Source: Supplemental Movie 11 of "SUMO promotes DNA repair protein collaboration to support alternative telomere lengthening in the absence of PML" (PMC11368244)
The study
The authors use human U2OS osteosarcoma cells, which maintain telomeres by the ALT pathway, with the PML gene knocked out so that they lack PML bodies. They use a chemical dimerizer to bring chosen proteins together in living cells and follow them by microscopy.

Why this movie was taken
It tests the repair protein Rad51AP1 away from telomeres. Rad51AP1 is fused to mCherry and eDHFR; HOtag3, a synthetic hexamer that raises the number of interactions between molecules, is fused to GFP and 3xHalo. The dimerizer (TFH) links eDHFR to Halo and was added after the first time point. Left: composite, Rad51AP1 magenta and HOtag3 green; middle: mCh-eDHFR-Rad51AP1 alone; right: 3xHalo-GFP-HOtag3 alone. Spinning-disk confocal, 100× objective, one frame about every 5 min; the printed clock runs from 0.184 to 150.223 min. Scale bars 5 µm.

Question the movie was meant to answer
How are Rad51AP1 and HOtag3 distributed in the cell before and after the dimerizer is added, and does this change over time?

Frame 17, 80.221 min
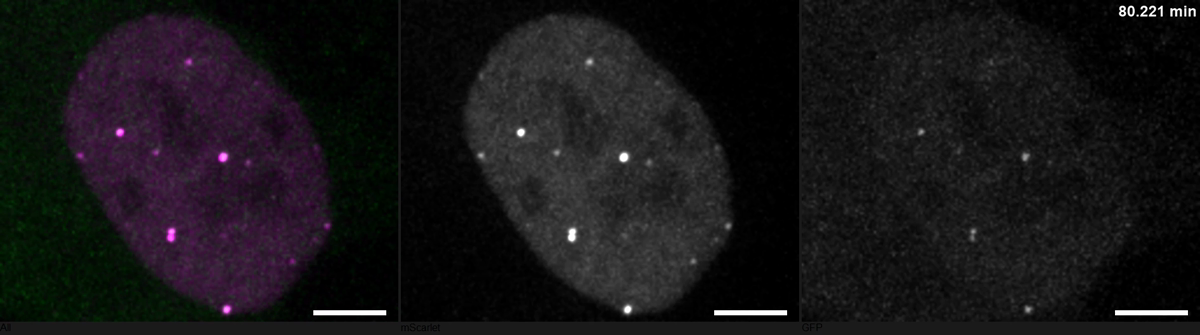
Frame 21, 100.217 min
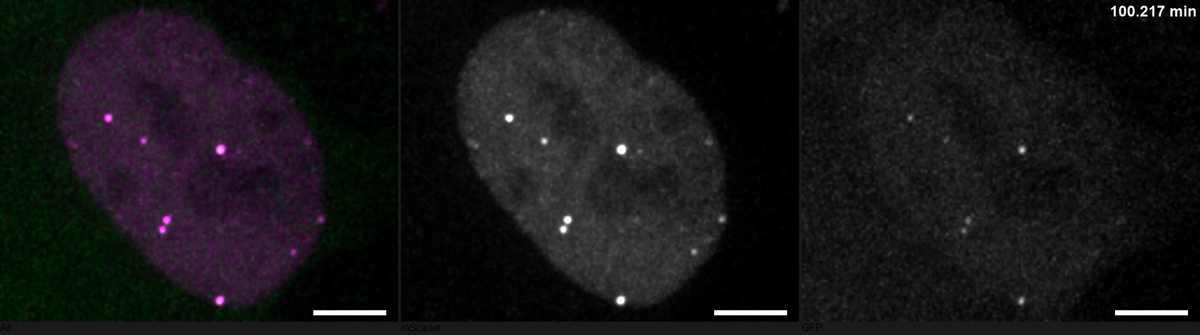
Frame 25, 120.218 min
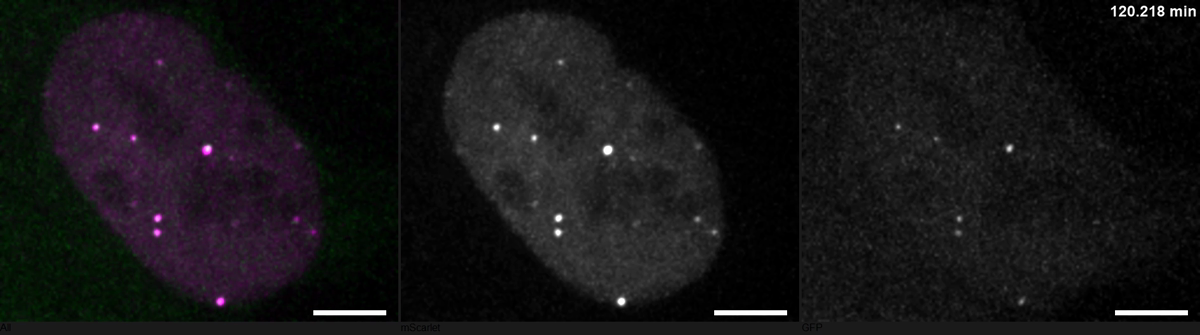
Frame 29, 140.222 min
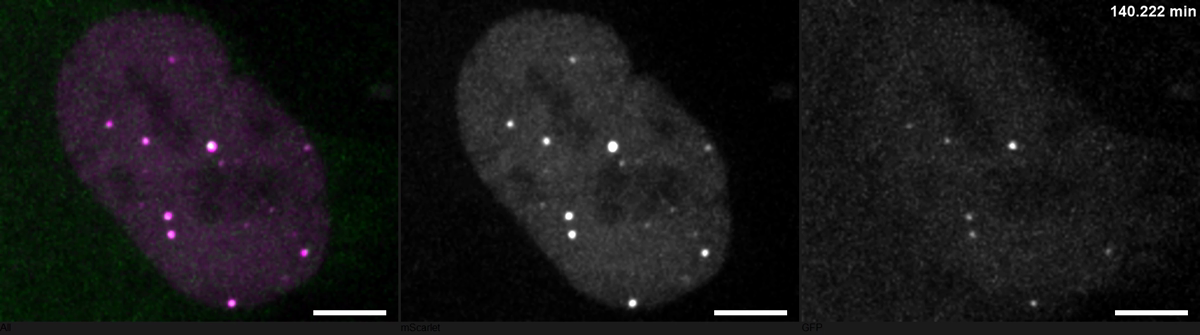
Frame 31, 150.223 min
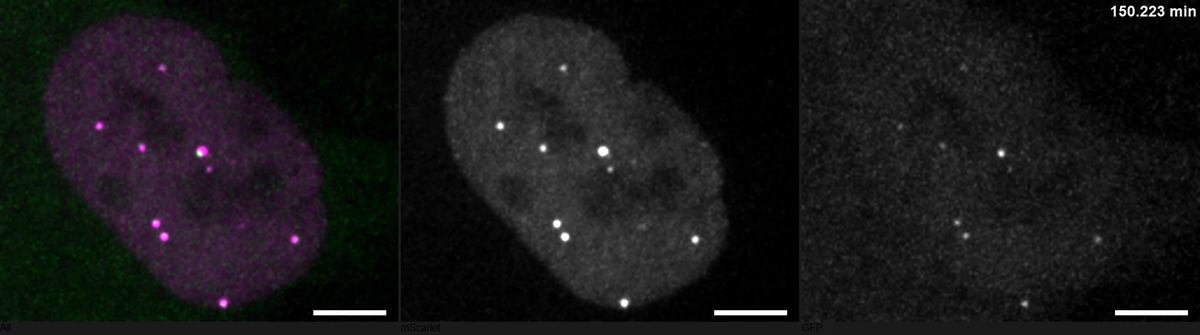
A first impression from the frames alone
After the apparent merger the joined focus leaves the rim site and settles near the inner focus's original position. Frames: at 125 min the focus lies close to the former rim position and at 130 min further along the edge. At 135 min it is over 3 µm back, near where the inner focus lay at 75-100 min relative to the pole focus. It then stays there with little movement, and no bright focus remains at the old rim site. Inference: the travelling site may be elastically tethered to its chromosome, so that after capturing a partner the pair is drawn back. That capture-and-return behaviour would differ from random collision of droplets. The five-minute interval leaves identity unproven; the rim focus could have left the plane while the inner one brightened.

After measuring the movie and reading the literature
Merged repair-protein spot jumps back toward inner spot's position
In one event in one nucleus, two Rad51AP1 spots became a single brighter spot that stayed near the nuclear edge for two frames and then jumped about 3 micrometres back to near where the inner spot had been, but the inner spot had already made such an out-and-back trip alone, so the return cannot be tied to capturing a partner.

This is one event in one cell, and the tests that would establish its cause (3D tracking, photoconversion, a chromatin label) cannot be run on the movie.

Late in the movie two Rad51AP1 foci at one side of the nucleus, one on the rim and one deeper, are replaced by a single brighter focus. The first reader said it then leaves the rim and settles near the inner focus's old place. The pixels support that description. With the nucleus aligned on other foci, the joined focus lies 1.0 to 1.3 µm from the mean rim position at 125 and 130 min. It then jumps 3.3 to 3.4 µm and in 4 of 4 remaining frames lies 0.6 to 1.3 µm from the inner focus's 75-100 min position and 2.1 to 2.8 µm from the rim site. Against an exact return, it rests three times the inner focus's scatter away, and only 0.7 µm from the midpoint.

Fusion is probable, not proven. The mCherry signal rises in five minutes from about 3,000 in each focus to at least 8,600, near the earlier sum, while two bright reference foci are steady, and the rim stays empty. Against it, identity is lost at 120 min, another focus brightened by about 65% with no merger seen, and another pair in this cell that looked single came apart again.

Capture followed by elastic return goes further than the data. The inner focus left its place and returned alone, 2.1 µm out at 105 min and back at 115 min, before meeting the rim focus. Steps above 1.5 µm were made by the inner focus (2 of 8) and the joined one (2 of 5), but by no landmark focus (0 of 103) nor the rim focus (0 of 8). So the joined focus moves like the inner one did: returning needs no capture. Confined random walks end as close in 3% to 15% of runs. No repeat was seen in three other movies; the search there was not validated.

The paper does not describe it; Fig. S9B shows the single bright focus without comment. The nearest known result is RAD51/MND1 elongated foci that retract and bring a second damage focus to the first; telomeres pulled by droplets relax back if they detach. Only the synthetic setting is new.

Next: fast 3D tracking with photoconversion and a chromatin label at each site, comparing returns of merged and unmerged foci over many events.

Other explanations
1. Chance: an unusually mobile focus, perhaps not attached to chromatin at all, happened to stop there. For: 14-15% in the milder null, n = 1, rest place near the midpoint. Against: two returns to the same area (alone at frame 24, as M at 28-31). About 30%.

2. No fusion: rim focus left or dissolved while the inner one brightened. For: 5-min gaps; focus D brightened about 65% from frame 25 to 28 with no merger seen. Against: about 2.8-fold rise in one interval; no rim focus in 6 of 6 later frames; maximum projections are described in Methods, though not stated for movies. About 15%.

3. Overlap of two foci at different heights. For: 2D display; the other pair that looked single in frames 13-15 later separated. Against: M stays single and round for 6 of 6 frames through a 3.3 µm jump. About 10%.

4. Registration error. For: the first affine fit disagreed. Against: four later fits agree; raw distance to the pole focus falls from 8.6 to 6.5 µm in one interval, then 6.2-6.7, against 5.4-6.2 for I at frames 16-21. Below 5%.

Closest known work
Nearest: PMC13563089 (opened at selected passages). In living human cells, RAD51/MND1 elongated foci stretch and retract toward the damage core, and in examples a second 53BP1 focus is brought to the original focus as the elongated focus retracts, 'suggestive of a search and capture event'. Same: reach out, meet a second focus, return to the first's place. Differs: there a break-repair structure with a visible extension; here a synthetic HOtag3 assembly, round foci, no shown break or link.

PMC8988007 (opened at selected passages). Telomeres are tethered and rarely meet; pulled together by optogenetic droplets they can coalesce, and in several cases those that detached before contact relaxed back to original or more distal positions. Differs: the return there is of sites that failed to merge.

PMC8613291 (opened). Simulations: chromatin network hinders nucleolar coalescence. No return of a merged body in the passages read.

PMC7924958 (abstract only). Yeast Rad52 foci holding two breaks are larger.

Left as new: only the setting, one synthetic Rad51AP1/HOtag3 focus apparently fusing with a rim focus and ending further inside.

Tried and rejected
Registration without the nearby rim landmark: affine form unstable, replaced. mCherry peak height as fusion measure: saturates, replaced by integrated signal and GFP. Bleaching or focus change: two bright reference foci steady across frames 25-26. Repeated frames: none identical in succession. Random-walk nulls: 3% to 15%, not decisive. Other-movie merger search: 0 of 13 delayed returns in Movie 10, but not validated. Automatic finding of boxed fusions failed. Whole-nucleus jitter as cause of the jump: rejected, 0 of 103 landmark steps exceed 1.5 µm.

